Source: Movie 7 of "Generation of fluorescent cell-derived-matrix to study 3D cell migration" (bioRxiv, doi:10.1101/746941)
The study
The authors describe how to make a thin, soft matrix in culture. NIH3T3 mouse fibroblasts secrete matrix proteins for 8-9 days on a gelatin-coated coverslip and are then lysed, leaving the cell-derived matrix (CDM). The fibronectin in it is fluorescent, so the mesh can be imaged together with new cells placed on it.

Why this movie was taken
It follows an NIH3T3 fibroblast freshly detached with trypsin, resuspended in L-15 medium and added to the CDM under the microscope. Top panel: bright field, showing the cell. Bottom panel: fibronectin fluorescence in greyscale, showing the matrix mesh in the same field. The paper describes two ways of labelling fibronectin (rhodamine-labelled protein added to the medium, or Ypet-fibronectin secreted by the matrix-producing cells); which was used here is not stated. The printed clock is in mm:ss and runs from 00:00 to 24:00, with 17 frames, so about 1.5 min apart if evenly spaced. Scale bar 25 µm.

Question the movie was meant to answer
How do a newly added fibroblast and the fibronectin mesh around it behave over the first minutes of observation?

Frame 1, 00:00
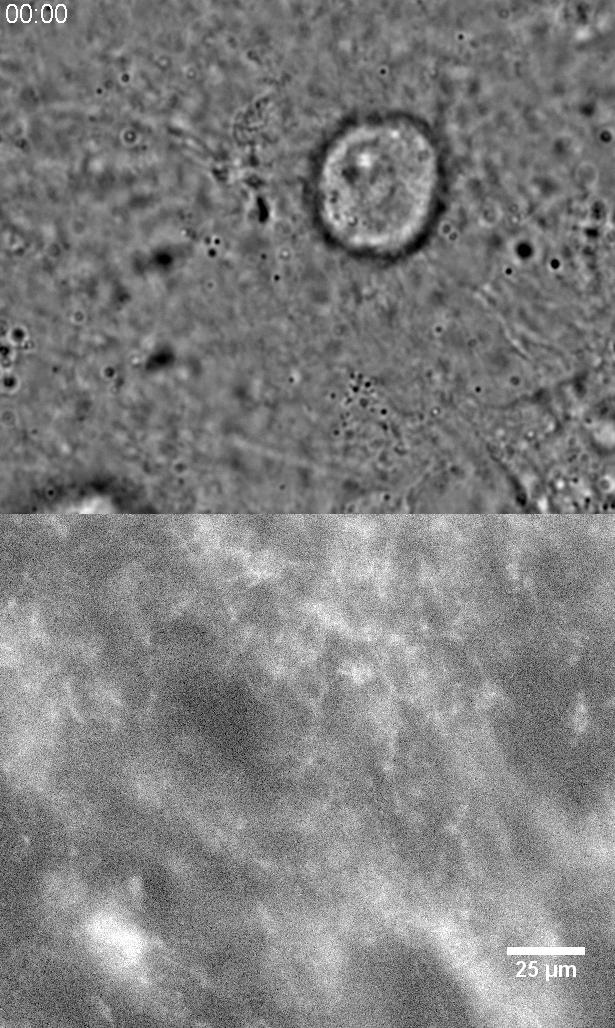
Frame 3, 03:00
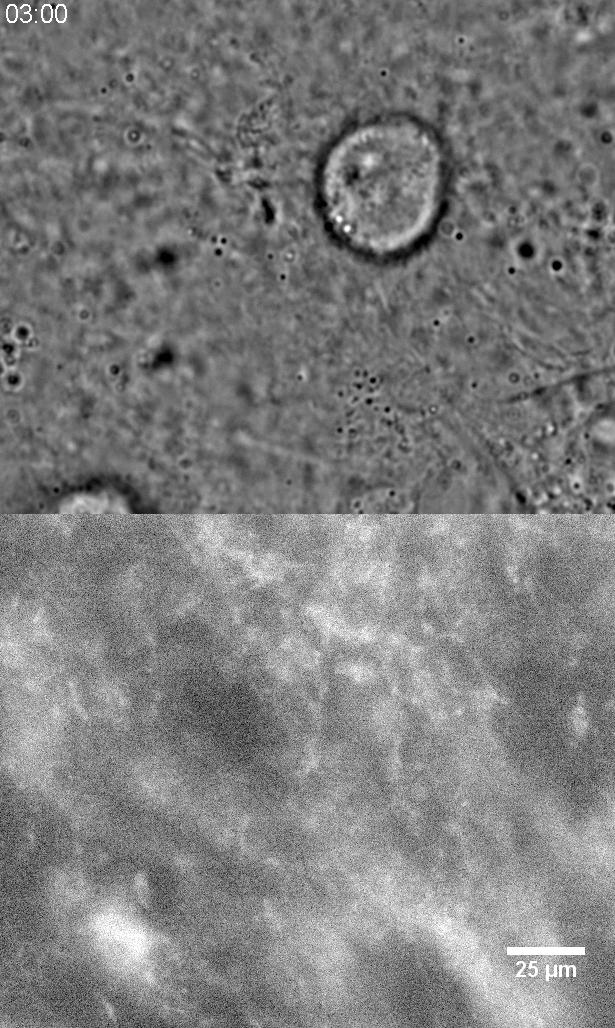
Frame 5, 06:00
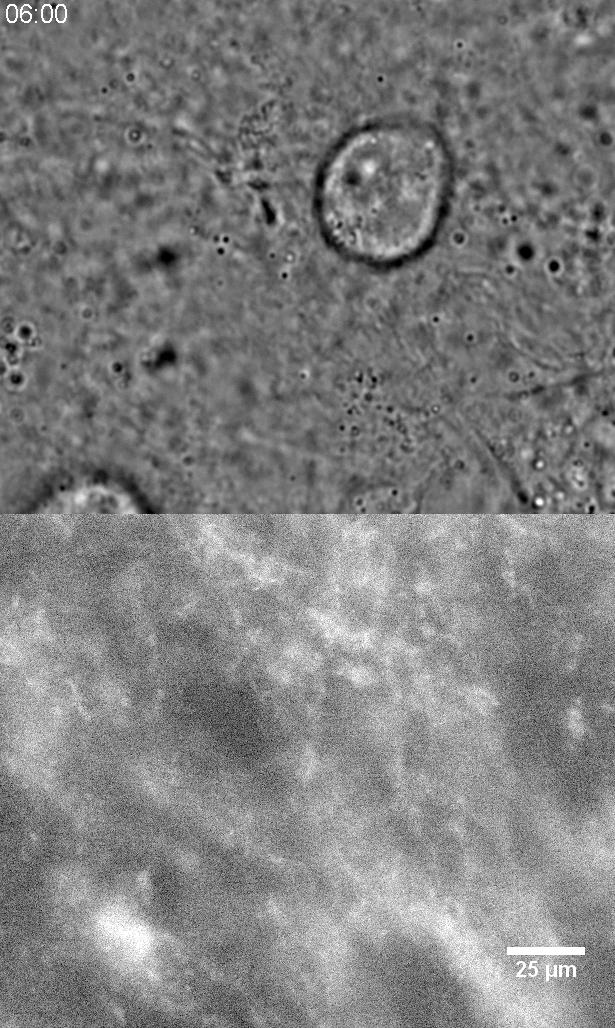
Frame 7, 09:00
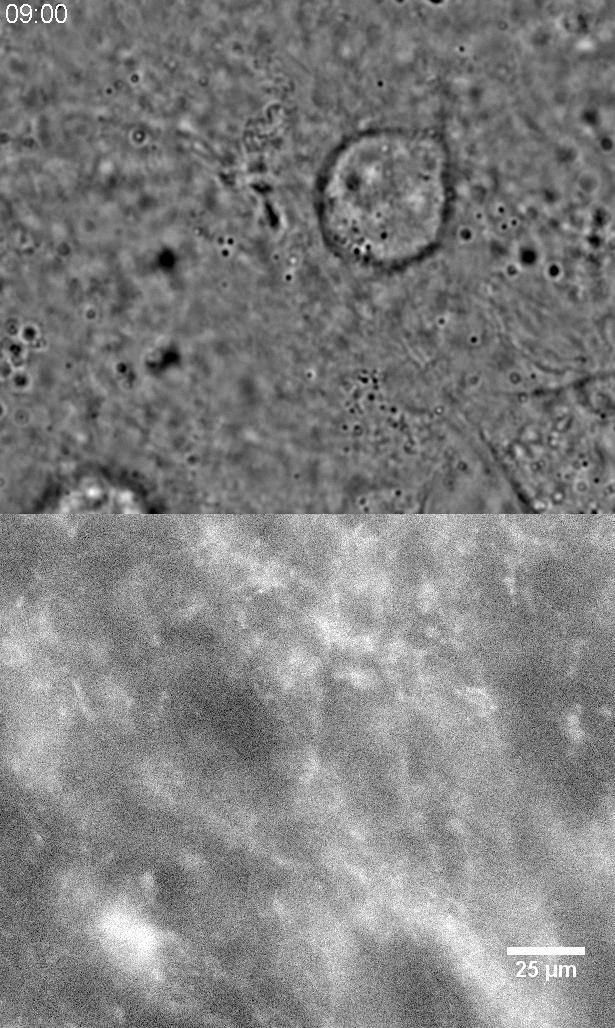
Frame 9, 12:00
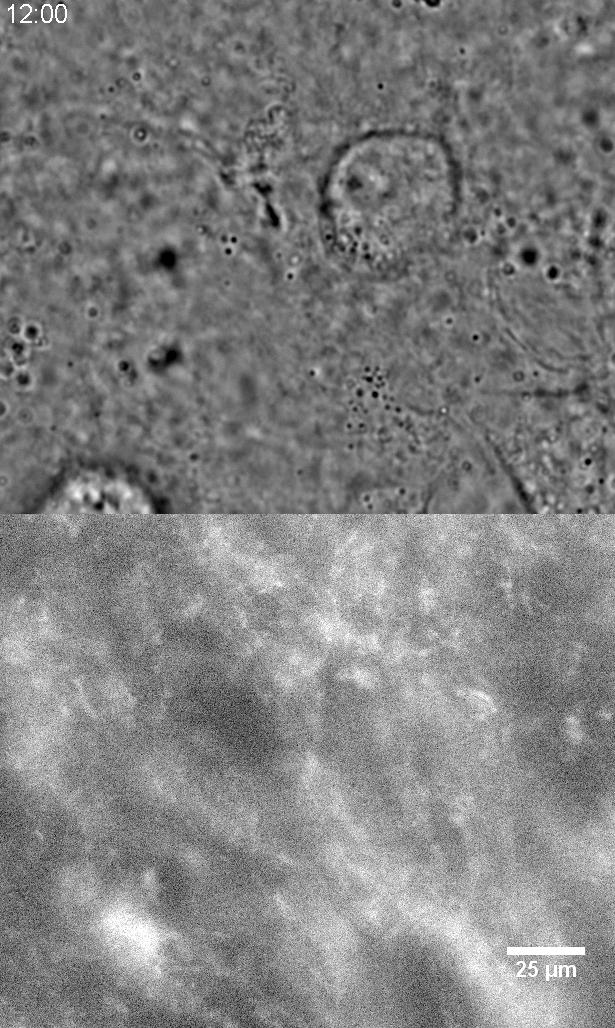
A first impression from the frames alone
The mesh converges fastest while the cell is still round, and slows as spreading becomes obvious. Frames, with the notes' measurements: about half of the final average inward displacement is present by 06:00, before clear asymmetric spreading; later intervals add less. If traction grew with spread area, the reverse would be expected. Inference: a round cell with a contractile cortex may already haul in slack, soft mesh, which then stiffens as fibres tighten. Alternatives are contact before the clock started, relaxation of the mesh after handling or adding cells, or pulling by another cell.

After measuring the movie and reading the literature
Mesh tightens early, but not toward the cell
In the one recorded event, the soft fibronectin mesh tightens about twice as fast in the first six minutes, while the added fibroblast still looks round, but the strongest tightening lies below and to the right of that cell and other cells are close by, so the movie does not show that the round cell is what pulls.

This is one event (1 of 1), and the tests that would name the cause, such as myosin block or a neighbour-free field, cannot be run on it. The one refuting test available, where the mesh converges, went against the claim that the round cell pulls it in.

The timing is largely right. With drift fitted out, mesh around the cell shrank in area by about 15% in the fibronectin panel and 13% in bright field over 24 minutes. By 06:00, a quarter of the time, 39% and 37% of this had happened; other choices of ring mostly gave 35-49%. The rate peaked between 01:30 and 04:30, then roughly halved, with a small late rise. Synthetic movies with known shrinkage were recovered accurately. A cell-free matrix in Movie 1 did not shrink, though that was after lysis, in another medium.

Two measurements weaken the claim. First, the early burst is directional: mesh above and below the cell came together early, while mesh to its left and right approached at a nearly even pace by the same test, with a later burst in fibronectin. Second, in the first six minutes the strongest contraction lay below the cell, while fibronectin in its footprint dilated. A sink fit puts the centre further to the lower right in both channels, although its exact position is poorly constrained.

Other sources of pull are close. Fig. 5, a wider crop of the same sequence, shows another round cell just beyond the movie's right edge; a third sits at bottom left, and a granular body at lower right may be an embedded cell (my inference).

The cell kept most of its halo until 06:00, but its outline was already cornered at 04:30, and the contact side is hidden. It later spread to the lower right, so a hidden one-sided contact is my leading explanation (0.4), with neighbours close behind (0.35) and passive relaxation less likely (0.15). Against my own choice, the fitted centre lies beyond the visible cell, and distant mesh also contracted early. A symmetric pull by a round cortex is unlikely; stiffening is untested.

The source paper says only that entry occurs within minutes and plots no mesh motion for this experiment. Early pulling under a still-rounded fibroblast is known in kind: on fibronectin pillars, small transient displacements were seen in the earliest phase, before a large rise and later fall. What remains new is the timing and off-centre position in one confounded example.

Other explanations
1) Neighbours pull (0.35). For: the sink lies toward a granular, straight-edged body at lower right, possibly an embedded cell (identity inferred); Fig. 5 shows another round cell just right of the movie crop, which seems to enter the movie edge late; a third round cell is at bottom left. Against: the lower-right body shows no clear shape change, and the half-ring at the bottom-left cell gives only -1.0% FN / -3.5% BF by frame 5 (total -7.1 / -11.0%). 2) Passive relaxation after adding cells or medium (0.15). For: decaying rate, and far mesh contracts mostly early. Against: strain is larger near the cell, the first interval is slow, Movie 1 mesh does not shrink. 3) Round cell with contractile cortex hauling slack symmetrically, then mesh stiffening (0.07). Against: off-centre sink, dilated footprint, E-W approach not front-loaded; stiffness never measured. 4) Drift, focus or display artefact (0.03). Against: translation is fitted out, FN sharpness nearly stable, BF agrees, synthetic tests pass.

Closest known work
Nearest opened: PMC2581916 (Dubin-Thaler 2008; passages read), fibroblasts spreading on fibronectin-coated pillars. Same: small transient pillar displacements already in the earliest phase P0, under a cell body that hides the contact in bright field; force later peaks at P2 onset, then falls 40% over 15 min. Different: pillars, not a soft fibre mesh; low force in the middle phase; a 5-fold jump at the onset of late spreading; P0 displacements small and transient. Left as new: only the timing and off-centre position of sustained mesh contraction around one entering cell. Not opened, seen in search only: PMC9395190 (oscillating force dipoles in 3D migration), not checked for entry; PMC4749947 (HUVEC traction and spread area on micro-posts).

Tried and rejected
Whole-panel shifts mix drift with strain, so not used. Long-range matching to frame 1 fails near the cell late on; replaced by step-by-step fields. Mean radial flow centred on the cell is outward at R = 60-80 px and inward overall in FN only from about 120 px, so a simple inward-displacement average misleads. Sink fits for frames 9-17 have low R2 in FN (0.20-0.21) and are not interpreted. First Movie 1 control failed on image format and was rerun.

